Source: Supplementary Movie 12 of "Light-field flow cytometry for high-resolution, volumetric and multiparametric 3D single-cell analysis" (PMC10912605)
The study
The authors build an imaging flow cytometer that records fluorescent cells moving through a microfluidic channel. A microlens array captures several views of a cell in one camera exposure, and a volume is computed from them by deconvolution. They test it on beads and on several mouse and human cell types.

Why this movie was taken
It belongs to a series on human Jurkat T cells given 1 µM staurosporine, a kinase inhibitor widely used to induce apoptosis, for different times; here 120 min. Cells were then stained, fixed and flowed through the chip. Cyan is the nucleus (SYTO16, 516 nm); magenta is mitochondria (MitoTracker Deep Red, 680 nm). For two-colour imaging, adjacent camera frames are paired. Each frame is a reconstructed volume in a wireframe box with X, Y and Z axes. The printed clock runs from 0.000 to 0.065 s; acquisition was 200 frames per second. Scale bar 500 voxels = 32.5 µm. Some movie frames may be repeats.

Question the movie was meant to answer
What do the nucleus and mitochondria of flowing cells look like in 3D after 120 min of staurosporine, and do cells differ from one another?

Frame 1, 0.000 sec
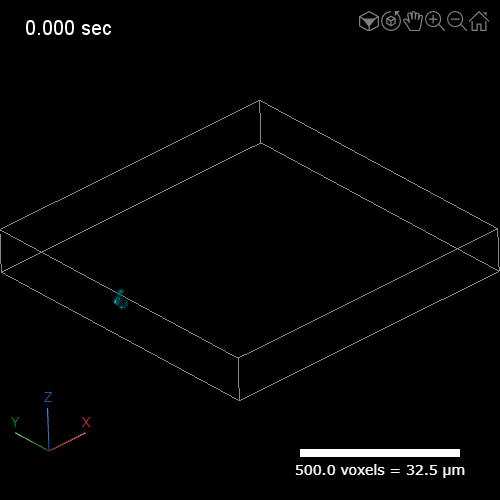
Jurkat cells are human T-lymphoblastoid cells that normally have a large, rounded nucleus filling most of the cell, with mitochondria packed into the thin cytoplasmic rim. Mitochondria supply ATP and also hold the apoptotic trigger. In other work, staurosporine's broad kinase inhibition leads BAX and BAK to permeabilise the outer mitochondrial membrane, releasing cytochrome c and activating caspases, which drive chromatin condensation and nuclear fragmentation. SYTO16 binds nucleic acid and so reports nuclear shape and compaction. MitoTracker Deep Red reports mitochondrial distribution, and its loading before fixation depends partly on membrane potential. Because these cells are fixed, the millisecond clock records their passage through the channel, not the progress of death. Each cell is a separate snapshot at 120 min, and the comparison is between cells.

At this moment the volume is almost empty: one faint, uneven SYTO16 patch about 3–4 µm across lies at its edge, with no visible MitoTracker signal. That is small for an intact Jurkat nucleus, so it may be a nucleus only partly inside the reconstructed volume, or a nuclear fragment or apoptotic body. Neither its patchiness nor the missing mitochondrial signal can yet be read as apoptosis, since dim signal and incomplete reconstruction at the edge could give the same picture.

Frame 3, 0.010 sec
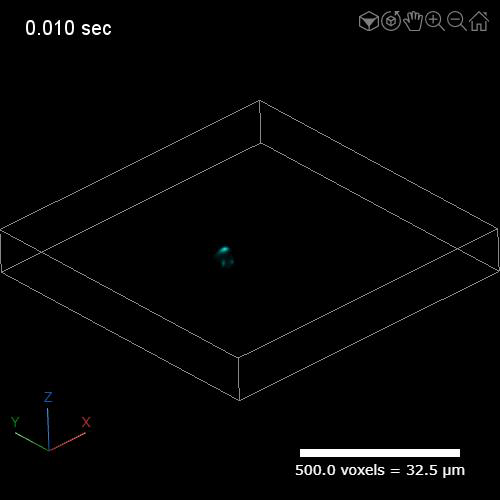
A single cell is probably being carried through the channel at about 2 mm/s, sampled first for its nucleus, then its mitochondria, then its nucleus again. The MitoTracker-labelled mass at 0.005 s lies close to midway between the two SYTO16 positions, so the absence of mitochondrial signal I noted earlier reflects channel alternation, not loss of mitochondria.

The mitochondria form a compact mass about 5 µm across, with a faint trailing extension. They therefore kept some dye, but this alone does not show an intact membrane potential.

The nucleus now lies well inside the volume yet still spans only about 4 µm, which weakens the partial-entry explanation. Its SYTO16 is concentrated in a bright cap with two dimmer foci. This fits chromatin condensed against the nuclear edge or early fragmentation, although a display showing only the brightest regions could look similar. Because the cell is fixed, its altered appearance since 0.000 s probably reflects rotation or reconstruction.

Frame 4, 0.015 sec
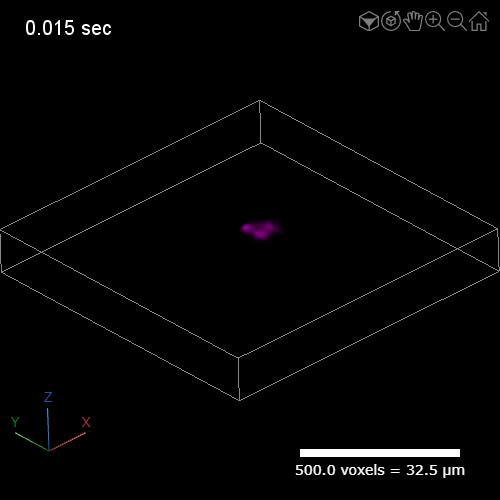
The same fixed cell probably continues along its path: its mitochondria now lie about 9 µm beyond the last nuclear position in projection, consistent with the earlier speed of about 2 mm/s. The return of MitoTracker signal as SYTO16 disappears supports channel alternation.

The mitochondria form an irregular mass about 8 by 4 µm, with three brighter lobes joined by dimmer signal, broader than the compact body seen at 0.005 s. Fixed mitochondria cannot spread within 10 ms, so a new viewing angle or reconstruction differences probably explain the change. The long axis does not follow the direction of travel, so motion blur alone is a poor explanation.

No clear mitochondrial shell surrounds a large nuclear gap. That could reflect mitochondrial clumping in a shrunken cell, which other work describes during apoptosis, but resolution and display threshold could merge or hide a thin rim. Cytochrome c release and caspase activity are not reported by these dyes.

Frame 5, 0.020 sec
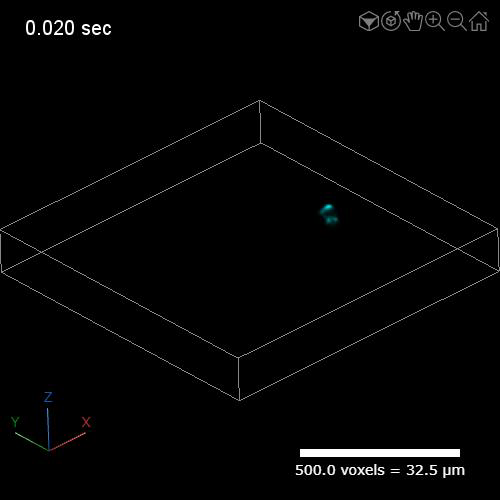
The nucleus of what is probably the same fixed cell returns with its chromatin still unevenly packed. SYTO16 forms a bright cap at one end and a dimmer, two-lobed region at the other, joined by faint signal along one side and spanning about 4 µm. Much the same pattern appeared at 0.010 s in a separate reconstruction, so random reconstruction noise is a weaker explanation, although a repeatable artefact or display threshold is not excluded. Chromatin condensed at the nuclear edge, or a nucleus beginning to lobe, would fit, but the faint connection means separate fragments cannot be claimed.

The nucleus lies about 14 µm beyond the mitochondria in projection, a longer step than the previous 9 µm. If flow is steady at about 2.3 mm/s, the mitochondria at 0.015 s trailed the nucleus by roughly 2–3 µm, suggesting an off-centre cluster rather than an even rim. Uneven flow or channel misalignment could also produce this offset.

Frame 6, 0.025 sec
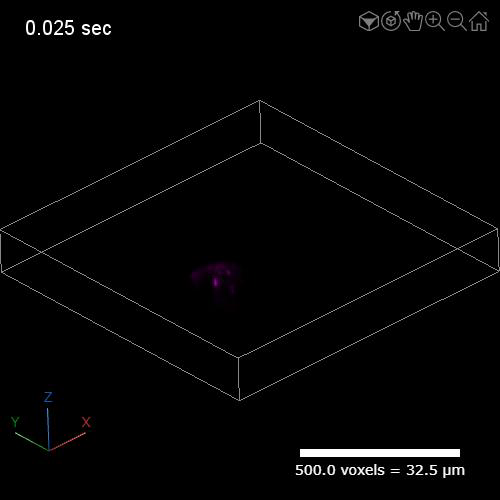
A second cell has probably come into view. Its mitochondria lie about 26 µm back toward the entry side in projection, a reversal that the first cell, near the exit at roughly 2 mm/s, should not make. No SYTO16 was visible upstream of this site at 0.020 s, so this could be a joined clip or a nucleus too dim to display.

These mitochondria form a dim arch about 10 µm wide with a fainter side limb, curving over one brighter focus. That is looser than the first cell's lobed cluster. The arch may be part of a perinuclear rim, with a gap where a nucleus could sit, but the focus within it could equally mean a dispersed or fragmented network. Untreated Jurkat cells imaged the same way also show mitochondrial arches and scattered foci, so neither shape marks apoptosis by itself. The faint MitoTracker signal says little about membrane potential, because the display appears to be rescaled for each volume, and one bright focus can make the rest look dim. The vertical smear probably reflects coarser axial resolution. This cell's nucleus is needed to judge its apoptotic stage.

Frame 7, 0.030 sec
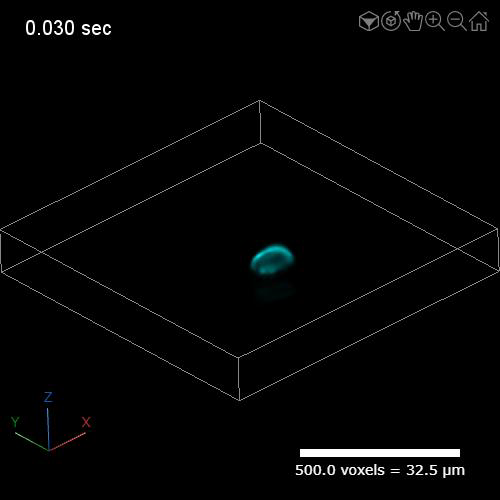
The second cell's nucleus has now been sampled, and it is still whole. SYTO16 outlines one smooth body about 9 by 6 µm, roughly twice the span of the first cell's nucleus. It lies about 12 µm downstream of the mitochondria seen at 0.025 s, matching flow near 2.3 mm/s, so both probably belong to the same cell. A nucleus this wide would fit beneath the 10 µm mitochondrial arch, favouring a loose perinuclear rim over a dispersed network.

SYTO16 is brighter along one curved edge than inside. This could be peripheral heterochromatin or early chromatin margination, but untreated nuclei recorded the same way often show the same bright upper rim, so it is not evidence of treatment; deconvolution can also accentuate edges. The faint patches below are probably axial reconstruction echoes, not fragments.

The two nuclei therefore differ in displayed size and smoothness after the same treatment. Cells committing to apoptosis at different times would fit, and so would a display limited to the first nucleus's brightest regions. A large nucleus upstream at 0.020 s should have been inside the volume, so I now favour a joined clip, although brightness cannot be compared between volumes.

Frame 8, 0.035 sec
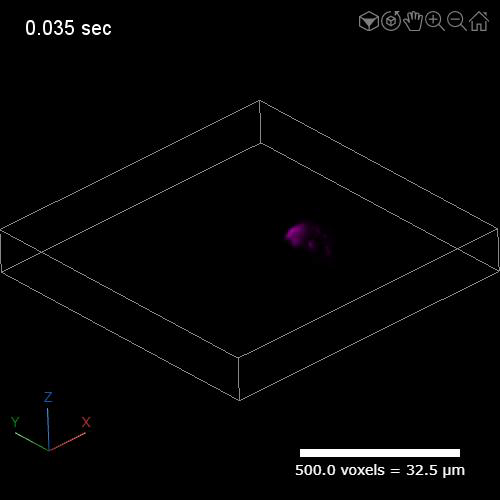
The second cell probably carries its mitochondria as a lopsided cap over its intact nucleus. MitoTracker is concentrated in a cluster about 4 µm across on one flank, then thins into dim, separate foci along an arc spanning about 10 µm. A similar span at 0.025 s supports mitochondria partly wrapping the nucleus. Because the cell is fixed, the brighter flank probably reflects rotation or reconstruction, not mitochondrial movement. The displayed signal is also nearly twice as strong as at 0.025 s, so the earlier dimness was probably not a property of the cell. Jurkat mitochondria can gather near the centrosome in healthy cells, so a cluster alone is not evidence of apoptosis. The isolated foci may be fragmented mitochondria, but the display threshold could break up a continuous network.

These mitochondria lie about 7 µm beyond the last nuclear position, and about 19 µm beyond their own earlier one, giving roughly 1.9 mm/s. They therefore trail the nucleus by about 2 µm. A fixed offset between channels could do this, but the first cell's mitochondria trailed by less than 1 µm at 0.005 s and by almost 3 µm at 0.015 s. A mitochondrial cluster off to one side of a turning cell therefore remains possible, as does uneven reconstruction.

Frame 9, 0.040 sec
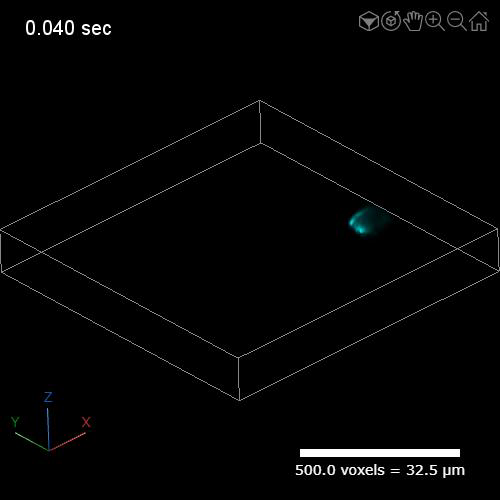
The second cell's nucleus is sampled again and still reads as one body, about 8 by 6 µm, with no separate fragments. The faint patches seen beneath it at 0.030 s are gone, supporting reconstruction echoes. SYTO16 follows a curved, trailing edge with two brighter foci, while the interior and leading side are dim. The bright edge lay on the upper side at 0.030 s and lies on the trailing and lower side now, so in one fixed nucleus it has either turned with the cell or been reconstructed differently. Dense chromatin lining part of the nuclear envelope remains possible, as early margination or ordinary heterochromatin; a one-sided crescent does not separate them, and untreated nuclei show crescents too.

The mitochondrial cluster at 0.035 s also lay on the trailing flank. Mitochondria and dense chromatin may share a side of the cell, but a directional bias in reconstruction or falling signal near the volume edge could brighten the same flank in both channels.

The nucleus lies about 13 µm beyond those mitochondria, after a step of only 7 µm. The same short-long pattern flanked the first cell's 0.015 s sample but was almost absent around 0.005 s, when the steps were 11 and 12 µm. The offset is therefore not constant, and a fixed error between channels cannot explain it alone.

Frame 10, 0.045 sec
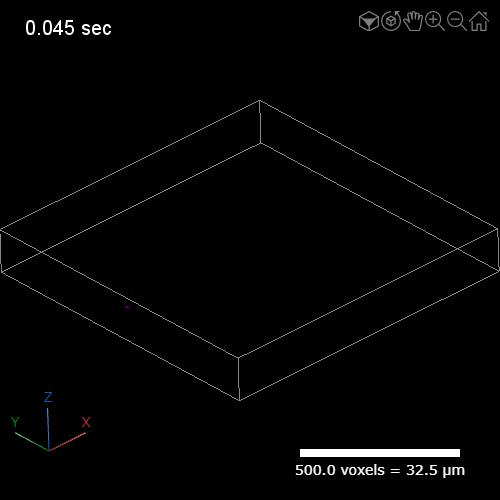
A third cell may be entering the volume, and the second has probably left or been replaced by another joined clip. The second cell's nucleus was already near the exit, and the next step would put its mitochondria at or beyond the far face. Their absence is therefore no evidence of lost membrane potential.

The only remaining signal is a dim MitoTracker speck about 1 µm across on the entry face, close to where the first cell entered and well upstream of the second cell's positions. It is far too small for a Jurkat mitochondrial network, so it is probably the leading edge of a cell only partly inside, or the brightest point of a weakly labelled one. A small apoptotic body carrying mitochondria, or reconstruction noise, would look the same. If a cell is arriving, its nucleus should appear roughly 12–14 µm downstream in the next sample. Until then, this speck says nothing about the cell's response to staurosporine.

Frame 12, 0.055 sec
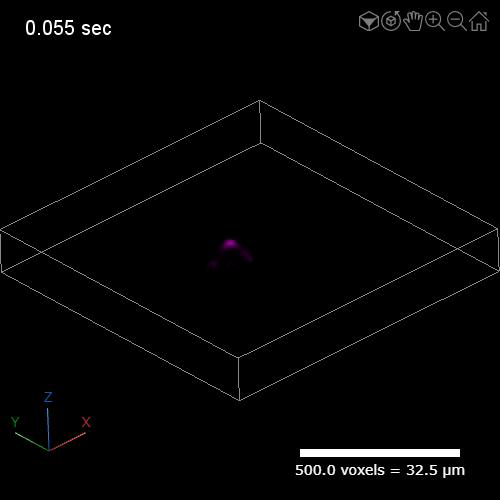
A third cell has arrived, and its chromatin appears to be unevenly packed. At 0.050 s its nucleus lay about 15 µm downstream of the 0.045 s speck, close to the step predicted, so that speck was probably part of this cell rather than noise or an apoptotic body. SYTO16 shows one intense focus, about 2 µm across, at the upper leading edge of a dimmer, notched body about 7 µm wide. This fits focal chromatin condensation, but an RNA-rich nucleolus or a normal nuclear indentation could look similar.

About 10 µm further on, its mitochondria form an arch about 9 µm wide, with one bright crest and two fading limbs. They probably cap the nucleus, although the reconstruction may exaggerate an arch also seen in the second cell, and untreated cells imaged the same way show such arches.

This nucleus is intermediate in displayed size but has the most concentrated SYTO16 so far, so size and unevenness do not rank the three cells in the same order. Its focus is on the leading side, opposite to the second cell's trailing crescent, which argues against a fixed bias along the flow. A bias along depth remains possible: the first cell's cap and the second cell's rim at 0.030 s also lay on the upper side, as in most untreated nuclei.

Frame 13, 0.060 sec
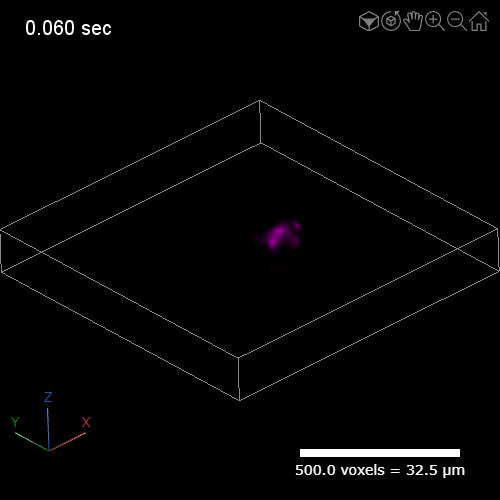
The mitochondria now appear as a thicker, brighter mass about 8 by 6 µm, probably belonging to a fourth cell. MitoTracker is concentrated in one broad limb, joined over a dim gap to a thinner limb, with a small, nearly separate focus beside it and a faint trailing extension. Earlier samples alternated between channels; here MitoTracker follows MitoTracker, so a nuclear sample is probably missing between them. If the camera kept alternating, at least 10 ms separate the two volumes, and the third cell should have moved about 20 µm. This mass lies only about 10 µm further on in projection, which favours a joined clip. The printed clock would hide the missing time, and if it is right instead, the distance fits the third cell sampled again.

If this is another cell, its denser network adds to the variation at 120 min, though brightness cannot be compared between volumes. If it is the same fixed cell, rotation or reconstruction altered the shape. The gap could hold a nucleus, but without SYTO16 its apoptotic stage cannot be judged.

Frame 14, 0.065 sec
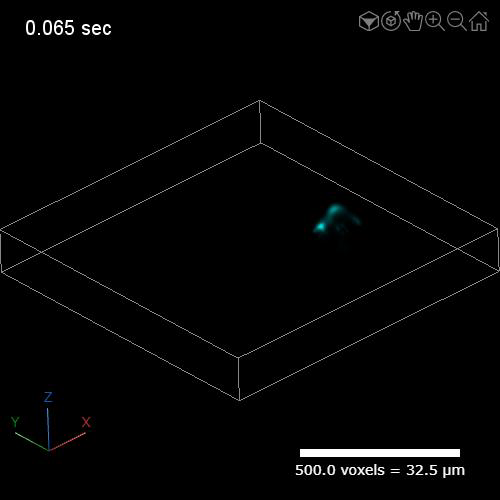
The nucleus belonging to the 0.060 s mitochondria has probably now been sampled, and its chromatin is strongly uneven. SYTO16 forms a bent band 9–10 µm across, with an intense focus on the trailing flank, a dimmer crest and a faint leading limb, while little signal fills the space beneath. Chromatin condensed along part of the nuclear envelope would fit, as would a lobed nucleus; reconstruction or display threshold could also hollow out an intact one. Untreated nuclei imaged the same way can show upper crescents over a dim interior. The bands connect, so fragmentation is not shown.

The nucleus lies about 11 µm beyond the mitochondria, as expected at about 2.1 mm/s. Judged down to the same faint level, the mitochondrial mass is also about 9 µm across, and both arch over a dim space open on the same side. Mitochondria partly wrapping the nucleus would fit, but a reconstruction favouring the upper surface could give both arches, so the gap at 0.060 s need not have held the nucleus. The trailing focus, opposite to the third cell's, adds to the case for a fourth cell, although rotation of the third remains possible. Nuclei therefore appear to vary at 120 min, but apoptotic stage remains unproven without a caspase marker.

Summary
In other work, staurosporine inhibits kinases broadly and drives mitochondrial permeabilisation, caspase activation and chromatin condensation. These Jurkat cells were fixed after 120 min, so the clock follows their passage at roughly 2 mm/s, not the progress of death. Alternating samples show nucleus or mitochondria, so a missing signal does not mean a lost organelle. Clips are probably joined and the display appears rescaled for each volume, so brightness cannot be compared between cells.

The first cell (0.000–0.020 s) probably carried a small, uneven nucleus about 4 µm across, with compact or lobed mitochondria. The second (0.025–0.040 s) kept one nuclear body of 8–9 by 6 µm under a loose, lopsided mitochondrial cap. A third probably entered as a speck at 0.045 s, then showed a notched nucleus with one intense focus at 0.050 s and arched mitochondria at 0.055 s. Thicker mitochondria at 0.060 s and a bent nuclear band at 0.065 s probably belong to a fourth cell. Later samples, to 0.205 s, add several more, including a compact nucleus beside a mitochondrial crescent (0.130–0.145 s) and a small body with punctate mitochondria (0.190–0.200 s); eight later volumes show only background. Shape changes within a cell probably reflect rotation or reconstruction.

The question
The movie answers partly. Nuclei range from small and patchy (0.010, 0.020 s) through single and smooth-edged (0.030, 0.040 s) to notched or bent with an intense focus (0.050, 0.065 s). Mitochondria range from compact or lobed clusters (0.005, 0.015, 0.060 s) to looser arches or caps (0.025, 0.035, 0.055 s). The cells therefore appear to differ, most clearly in nuclear size. However, the study's untreated cells, imaged the same way, also show rim-bright nuclei, caps, and arched or clustered mitochondria, so those shapes cannot be assigned to staurosporine. The study's wide-field movie gives firmer support: untreated nuclei are single and mostly 7–10 µm across, whereas at 120 min single nuclei of about 8 µm pass alongside small nuclei split into several bodies. Few cells pass, their pairing is inferred, and without a caspase marker apoptotic stage is not established.

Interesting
First, nuclear span differs about twofold between the first two cells (0.020, 0.030 s). This could mean that cells condense their chromatin at different times, as the mixed wide-field nuclei suggest, or that only the first nucleus's brightest regions are displayed. Confidence is moderate for the difference, low for its cause in these cells. Measuring DNA-stain volume and cleaved caspase-3 in many treated and untreated cells would test it.

Second, SYTO16 is concentrated on one side of several nuclei (0.020, 0.040, 0.065 s). Chromatin margination could do this, but most untreated nuclei are also brighter on the upper side, so a reconstruction bias along depth is at least as likely. Co-staining with a DNA-specific dye and lamin B1, then confocal imaging, would help.

Third, mitochondria often lie to one side (0.035, 0.060 s). They may gather near the centrosome, as they can in healthy lymphocytes, or clump during apoptosis; one-sided clusters in untreated cells show that the asymmetry alone is not a death sign. Labelling the centrosome and cytochrome c, with and without a caspase inhibitor, could separate these.

